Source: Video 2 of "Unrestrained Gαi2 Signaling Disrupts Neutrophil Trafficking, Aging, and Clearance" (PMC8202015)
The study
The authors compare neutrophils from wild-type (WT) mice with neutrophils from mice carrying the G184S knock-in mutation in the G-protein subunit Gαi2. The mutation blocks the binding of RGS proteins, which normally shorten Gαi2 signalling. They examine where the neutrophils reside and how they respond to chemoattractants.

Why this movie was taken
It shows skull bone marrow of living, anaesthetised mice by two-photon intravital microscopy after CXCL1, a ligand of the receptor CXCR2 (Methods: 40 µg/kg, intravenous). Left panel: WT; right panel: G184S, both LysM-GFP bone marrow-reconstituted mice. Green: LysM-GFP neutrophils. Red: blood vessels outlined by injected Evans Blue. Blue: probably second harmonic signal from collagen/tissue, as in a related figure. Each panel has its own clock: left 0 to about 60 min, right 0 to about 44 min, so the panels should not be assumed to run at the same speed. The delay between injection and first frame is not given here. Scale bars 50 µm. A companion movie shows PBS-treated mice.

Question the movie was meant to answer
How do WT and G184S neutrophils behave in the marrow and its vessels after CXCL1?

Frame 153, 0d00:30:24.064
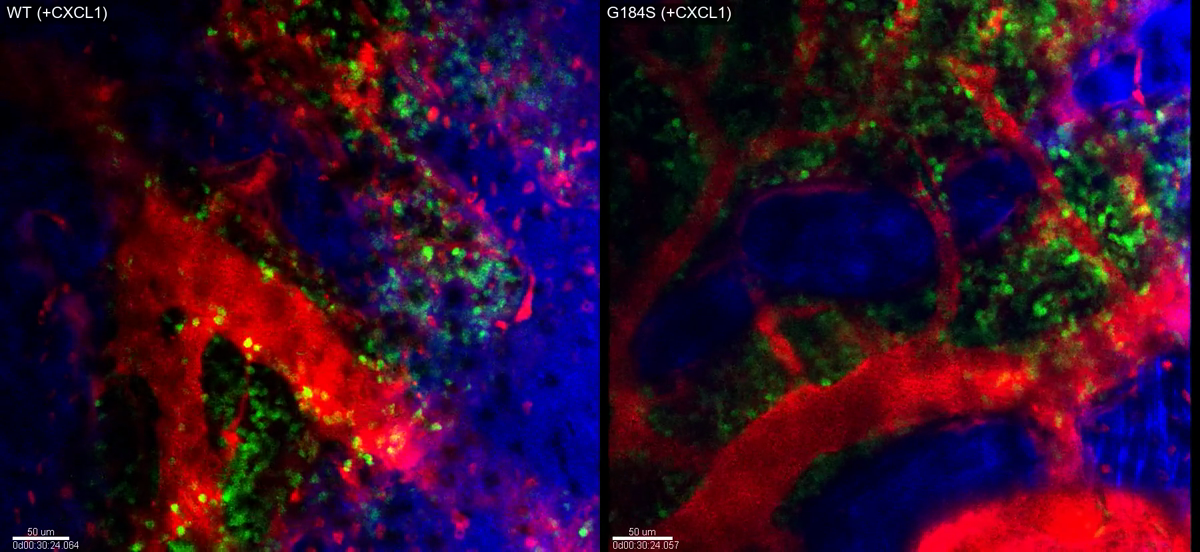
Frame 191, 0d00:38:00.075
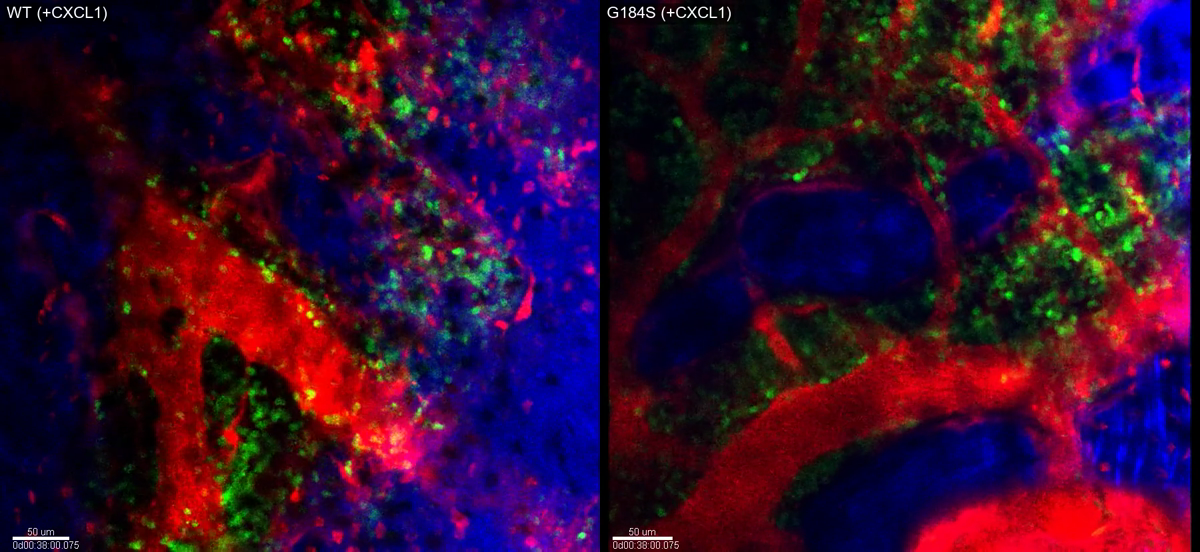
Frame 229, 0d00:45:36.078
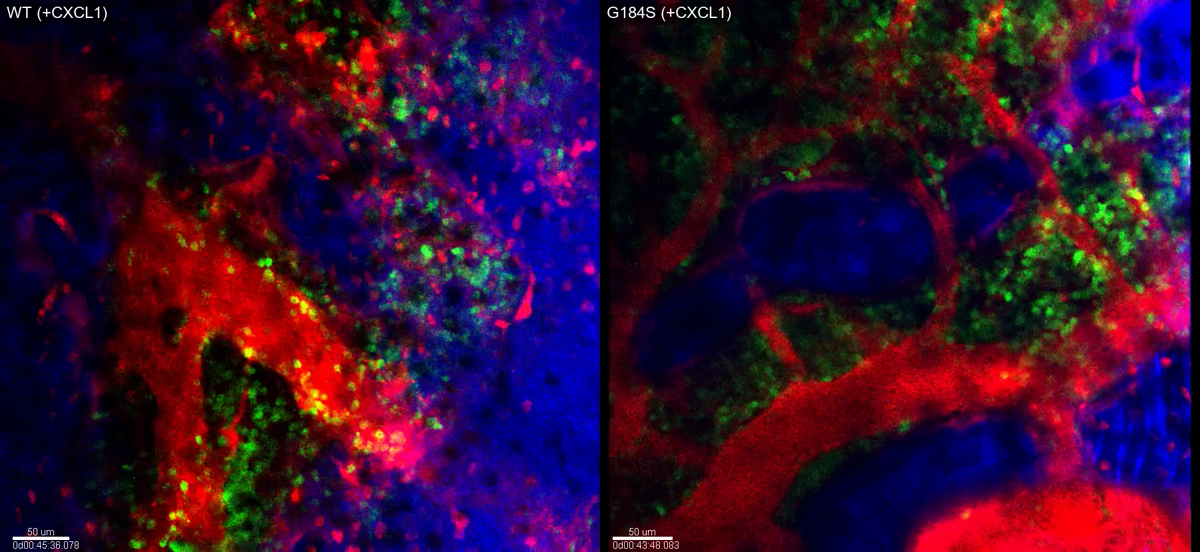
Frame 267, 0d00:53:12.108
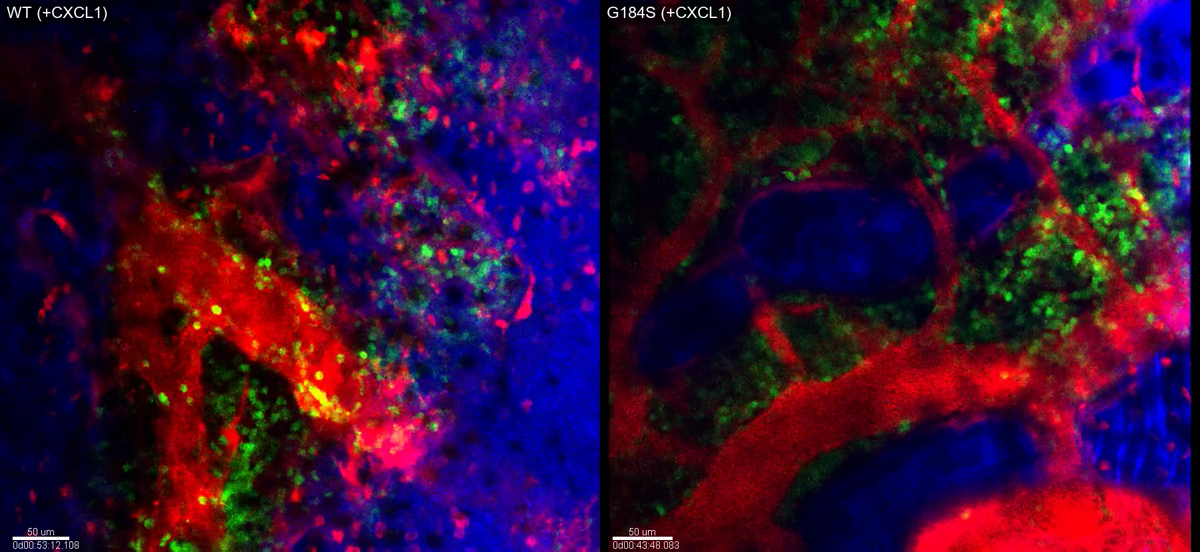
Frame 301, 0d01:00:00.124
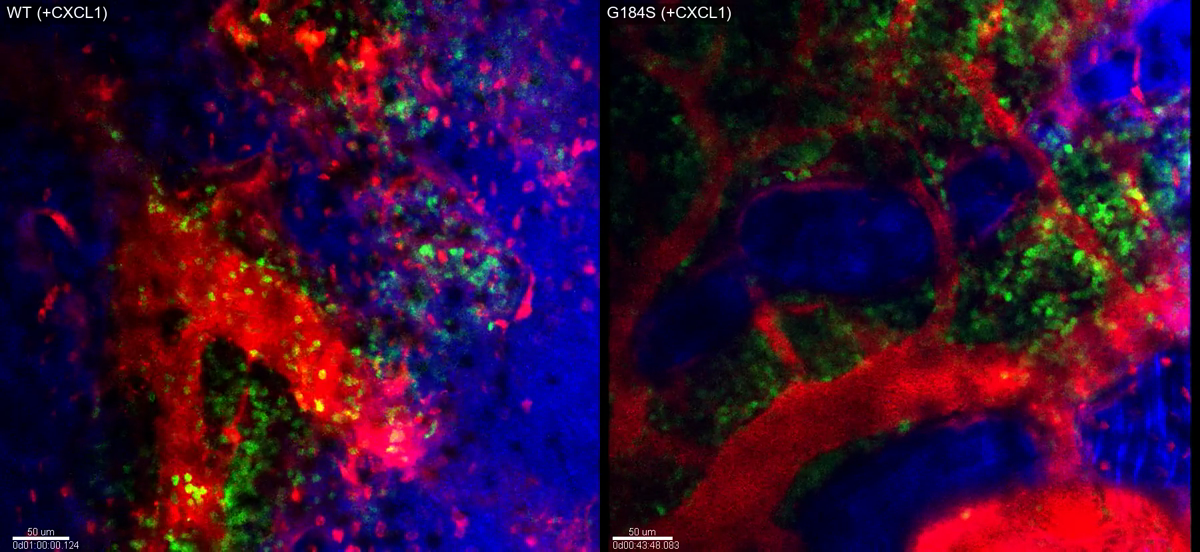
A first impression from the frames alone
WT neutrophil build-up on the sinusoid is late and has two phases. Seen: GFP cover over the large sinusoid rises modestly by 9-15 min, then holds level with turnover. It climbs only after about 38 min and keeps rising to about two and a half times its start by 60 min. Known: CXCR2 signalling and integrin activation begin within seconds to minutes. Inference: a rise this late is hard to explain as the direct response to one intravenous bolus. It could reflect a second step, such as induced endothelial adhesion molecules, a neutrophil-derived relay (LTB4 or CXCL2), or marrow-released cells returning to stick. The parenchyma does not visibly empty, so the vessel may hold cells rather than only pass them on. Focal drift and light-induced endothelial activation are rivals, although the PBS-treated WT field in the companion movie shows no rise.

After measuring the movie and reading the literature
Neutrophils in marrow vessel surge late after CXCL1
In one normal mouse given CXCL1, the number of neutrophils seen over a large bone-marrow vessel rose slowly for about half an hour of recording and then about four times faster, and most of the extra cells moved on within a minute rather than staying put.

First, the limits: this is one wild-type mouse and one field, no fixed-depth volume exists, and blood counts, flow and injection time are unknown for it. The cause is therefore untested.

The late climb is real in the pixels. GFP cells over the core of the large sinusoid went from about 20 to 56 in the hour. One change of slope at 33 min (30-36) fits much better than a straight line or smooth curve: 0.27 spots per minute before, 1.09 after. The whole lumen only doubles. The turn is nearer 30-35 than 38 min. The lower branch rises from the start, a flat plateau is not established, and the upper trunk levels off near 55 min.

The PBS wild-type vessel shows no rise. The CXCL1 G184S vessel shows none either, but its whole panel loses green signal and freezes at frame 220, so it is a weak control.

The field drifts toward bone: collagen area nearly doubles, the vessel looks wider and lower parenchyma also gains GFP. Against drift as the cause, collagen signal rises steadily and then slows; the tip, most covered by bone, gains no cells; the upper trunk, with almost no bone signal, gains most. Branch width does step up near 35 min, so drift or widening may contribute. Thresholds and display brightness do not explain the rise.

The inference of holding is weaker. Of 36 extra cells late in the movie, 11 remain in place for one minute and 7 for five; parenchymal cells mostly remain by the same measure. The upper trunk is the exception: 7.6 of 17.6 extra stay a minute. In successive frames bright round cells appear and move on within 12 s.

The simplest reading is blood neutrophilia. The same dose gives the highest wild-type blood count at 1 h and a poor rise in G184S (Fig 3A). This makes a rise over an hour expected, though it does not by itself predict the turn. 'Too late for a direct response' cannot be argued: Suppl Fig 3A labels this field '1 hr post CXCL1' and looks like late frames, yet the delay stays ambiguous. An induced adhesion molecule or LTB4 relay is neither shown nor excluded.

The paper already reports more intravascular neutrophils after CXCL1; only the timing and dwell are unreported, and eight searches found no such curve. After LPS, marrow granulocytes change behaviour from about 30 min too (PMC3625565). I rate it a modest detail of a known response. Ten-minute blood counts with fixed-depth volumes would decide.

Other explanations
1. Focal or tissue drift as main cause, about 22%. For: SHG area 28.6 to 51.2%, apparent trunk width 110 to 141 px and branch 44 to 55 px, with the width step in the branch falling near 35 min (45.8 to 51.6 px); lacunae appear; lower parenchyma also gains GFP area and spots. Against: SHG slope is steady then slowing (0.54 to 0.42 per min) without a jump at 33 min; the tip, with most SHG gain, gains no cells; the upper trunk, with almost none, gains most. No z-stack is available, so this cannot be closed.
2. A true second step (adhesion molecules, LTB4/CXCL2 relay, return and sticking), about 12%. For: >=5-min stayers 17.7 to 24.5 overall and 1.8 to 7.4 in the upper trunk. Against: in the trunk 5-min stayers are 9.4 mid and 9.5 late, and the staying fraction falls 0.50 to 0.33. No relay was tested.
3. Light-induced activation or slowed local flow making passing cells more visible, about 6%. The PBS WT vessel imaged for 60 min shows no rise, but laser dose is not stated and flow was not measured.

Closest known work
PMC8202015 (source, opened): nearest. Same movie and the same rise in intravascular WT neutrophils after CXCL1; it lacks the course inside the hour and the dwell. What is left as new is only that timing and short dwell, in one field. PMC3625565 (opened, passages): calvarial LysM-GFP imaging after i.v. LPS; granulocyte behaviour changes from about 30 min and clusters by 50 min; similar lag, but LPS and parenchymal swarming, not vessel occupancy. PMC9024980 (tried, no matching passage; not informative). PMC7363928 and PMC6767022 (abstract openings only). Eight searches found no time course of sinusoid occupancy after i.v. CXCL1; older non-open papers were not reachable.

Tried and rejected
Repeated frames in the WT panel: none found; G184S freezes after frame 220 and later frames were dropped. Lateral drift up to 6 px: corrected. Threshold or display scaling as cause: rejected. Red-to-green bleed-through: unlikely, since discrete round spots were counted and the bright red tip gains none. Flat plateau between two rises: not established. Holding as the main source of the gain: not supported overall (11 of 36), though nearly half in the upper trunk (7.6 of 17.6). Caveats: residence means a spot found again within 4 px, so crawlers count as leaving and detection flicker lowers all values; rolling, crawling and flow cannot be told apart at 12 s per frame. Not closed: z-drift.

